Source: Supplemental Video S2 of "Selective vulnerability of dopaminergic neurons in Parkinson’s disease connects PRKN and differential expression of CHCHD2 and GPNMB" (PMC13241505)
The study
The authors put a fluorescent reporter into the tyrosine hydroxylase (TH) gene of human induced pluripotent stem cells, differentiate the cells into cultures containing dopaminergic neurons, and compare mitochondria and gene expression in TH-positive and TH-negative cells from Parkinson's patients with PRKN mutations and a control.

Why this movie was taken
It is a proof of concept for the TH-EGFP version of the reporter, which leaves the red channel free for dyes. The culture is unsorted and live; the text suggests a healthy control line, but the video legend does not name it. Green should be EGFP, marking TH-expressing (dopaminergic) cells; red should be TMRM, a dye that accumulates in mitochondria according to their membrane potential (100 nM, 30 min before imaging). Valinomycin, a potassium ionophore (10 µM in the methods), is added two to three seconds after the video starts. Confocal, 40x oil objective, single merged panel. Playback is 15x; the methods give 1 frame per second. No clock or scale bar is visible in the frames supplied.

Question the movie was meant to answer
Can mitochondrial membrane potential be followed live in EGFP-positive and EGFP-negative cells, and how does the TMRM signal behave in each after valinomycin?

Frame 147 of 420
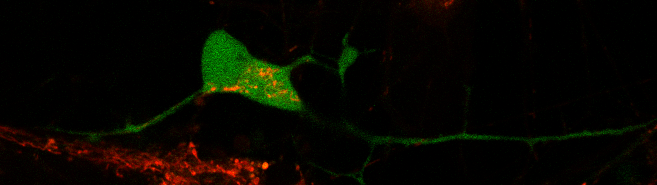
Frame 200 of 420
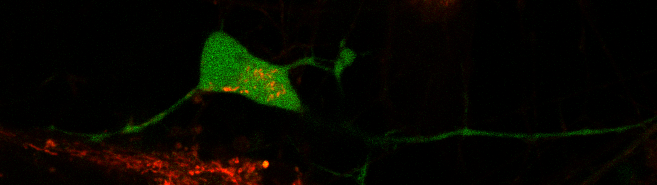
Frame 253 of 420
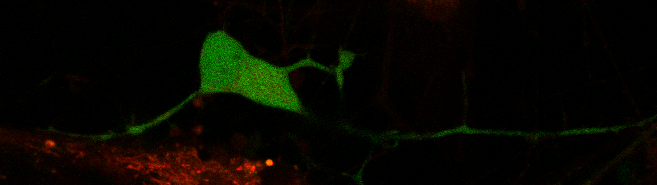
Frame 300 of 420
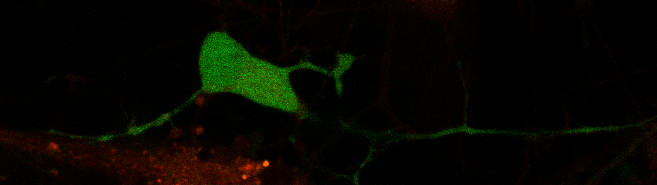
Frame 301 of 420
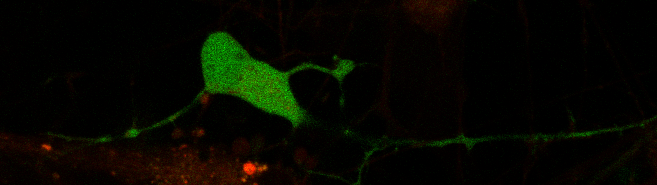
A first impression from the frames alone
Separate-looking mitochondria within one soma collapse almost together after a long delay, and the neighbouring cell follows about 40 s later. Seen: the TH-positive soma still has TMRM grains and a bright juxtanuclear row at 216, only traces at 228 and diffuse dye at 240, while the EGFP-negative network is still thread-like at 240 and mostly haze by 276. Established: TMRM leaves the matrix when potential falls. Inference: the grains look discrete, so synchrony probably comes from a shared cytosolic state (ATP exhaustion, calcium, potassium, permeability transition) and not from an electrically continuous network. Each cell would then have its own threshold time. Drug access and light damage remain alternatives.

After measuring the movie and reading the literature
Mitochondria in one cell fail at different moments
In one field of living human neurons given a potassium ionophore, mitochondria inside the same cell lost their charge-dependent dye at moments spread over tens of seconds and not together, and many unlabelled fibres and one unlabelled cell lost it before the dopaminergic cell body.

The tests that would decide the cause (vehicle, low light, cyclosporin A, oligomycin, a drug tracer, more fields) do not exist for this movie, so mechanism is untested. What follows concerns one field.

Valinomycin makes mitochondria leaky to potassium, and TMRM leaves the matrix as potential falls (established knowledge). The first reader saw mitochondria of a dopaminergic soma collapse almost together, with a neighbour following about 40 s later, and inferred a shared cytosolic trigger.

The sequence is real. The soma has grains and a bright juxtanuclear row until about frame 221 and is diffuse by 240; the EGFP-negative network becomes haze by 276-290. Dye is released and not just bleached or defocused: nuclear red triples between frames 151 and 231 while nuclear green stays level, and the network's diffuse floor rises.

Synchrony is not supported. Of 20 soma grains followed, 14 gave independent half-loss times with a middle half of frames 181-215; of 36 network grains, 20 gave 245-265. When I imposed one simultaneous collapse on the same frames, the same tracker returned a middle half only 3-8 frames wide, so the spread is not tracking error. The kymograph is a staircase. Some results cut the other way. The earliest soma times recur in the synchronous control and must be dropped. Only 10 of 14 soma and 10 of 20 network grains fall in a fast step. Starting at frame 184, the soma's middle half narrows to 14 frames, and several grains step with the row at 220-222. A shared late event, or a slow shared drive with individual thresholds, therefore remains possible; a single whole-cell switch does not fit.

The two-cell comparison is incomplete. Before the soma median, 16 of 17 EGFP-negative neurite grains, 3 of 3 grains of an EGFP-negative cell at the top edge, and 14 of 14 TH-axon grains had gone, against 3 of 20 network grains. Neurite times are partly compromised by focus drift.

The source legend states that TH-positive neurons lose potential first. That holds for the soma-network pair but not for the other EGFP-negative structures counted. Figures 4 and 5 and the supplemental information do not show this experiment. The nearest known result is asynchronous depolarisation of separate mitochondria under laser light; all-or-none collapse per cell is known in hepatocytes. What is left as new is the setting and a compartment order from one field. Light damage is not excluded, and jumps at frames 61, 181 and 301 blur absolute times. This is a modest correction and a caution about the TH-first reading.

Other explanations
1) Shared cytosolic trigger (ATP, calcium, potassium, permeability transition). For: each cell has its own window; late soma co-stepping at f220-222. Against: real spread is several times the synchronous control. A slow shared drive with individual thresholds, or a shared late event finishing the soma, survives; a single switch does not. 0.25.
2) Light/TMRM photodamage. For: 1 Hz scanning; asynchronous losses under laser in other cells and abrupt TMRM steps. Against: the losses in a check were reversible, here they persist. No vehicle arm, so untested. 0.25 as main driver.
3) TH-positive cells fail first because of lower potential (authors). For: TH soma precedes the network; 17 of 20 network grains go after the soma median. Against: 16/17 EGFP-negative neurite grains and 3/3 top-cell grains go before it. Neurite-to-neurite, TH axon (median f130) and EGFP-negative neurites (f132) do not differ. 0.1.
4) Focus drift. For: jumps at 61, 181, 301; falling axon green. Against: nuclear and network diffuse dye rises; row vanishes in 2 frames at constant soma green sharpness; axonal mitochondria do not return after refocus at 181 and 301. 0.05 for soma/network, about 0.3 for individual neurite times.
5) Electrical continuity. For: the row goes as a unit. Against: other grains remain bright after it. 0.05 for whole-cell timing.

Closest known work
Nearest: PMC2680654 (opened), review: distinct mitochondria depolarise consecutively and asynchronously under laser irradiation, revealing electrically separate organelles. Same: staggered loss within a cell. Left as new: only the setting (valinomycin, human iPSC-derived neurons) and the compartment order, in one field.
PMC13241505 (source; passages, Figs 4 and 5, MOESM4, MOESM8 opened): same movie, TH-first order claimed, no grain timing found.
PMC4244163 (opened): light-induced TMRM flickering in myotubes, synchronous multi-mitochondrion domains; reversible, no ionophore.
PMC3587568 (opened): hippocampal neurons; FCCP moves TMRM from single mitochondria to cytosol; with micromolar TMRM the spontaneous cytosolic rise usually starts in neurites, surface-to-volume ratio suggested. Differs: no collapse order under valinomycin.
PMC3950152 (opened): ethanol depolarises hepatocytes all-or-none per cell with different thresholds, the first reader's idea. Differs: still in vivo scoring; here loss is staggered within a cell.
PMC10627182 (opened): FCCP depolarisation speed depends on cell type.
PMC3541538 (opened): variable lag then abrupt ATP fall in neurons with little potential loss.
Seven of the eight searched topics gave no valinomycin single-mitochondrion timing in neurons; search covers titles and abstracts only.

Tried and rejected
Whole-soma mean red as timing readout (mixes mitochondrial and released dye). Per-grain sigmoid script failed; replaced by tracked half-loss. Undeduplicated tracks superseded by; its eta-squared (0.34 soma/network) and P values are descriptive only because tracks were not independent. 'Every grain takes 3-4 frames' rejected: true of 10/14 soma and 10/20 network grains. Soma times before about f150 rejected because the synchronous control reproduces them. Spot counts in neurites noisy after f200. Drug front along x: inconsistent (rho -0.11 soma, 0.35 network, 0.04 neurites). Brightness setting timing: rho about -0.05 in soma and network, but 0.52 in the TH axon, where it may matter. Duplicate frames: none. S1 as control: not potential-sensitive.

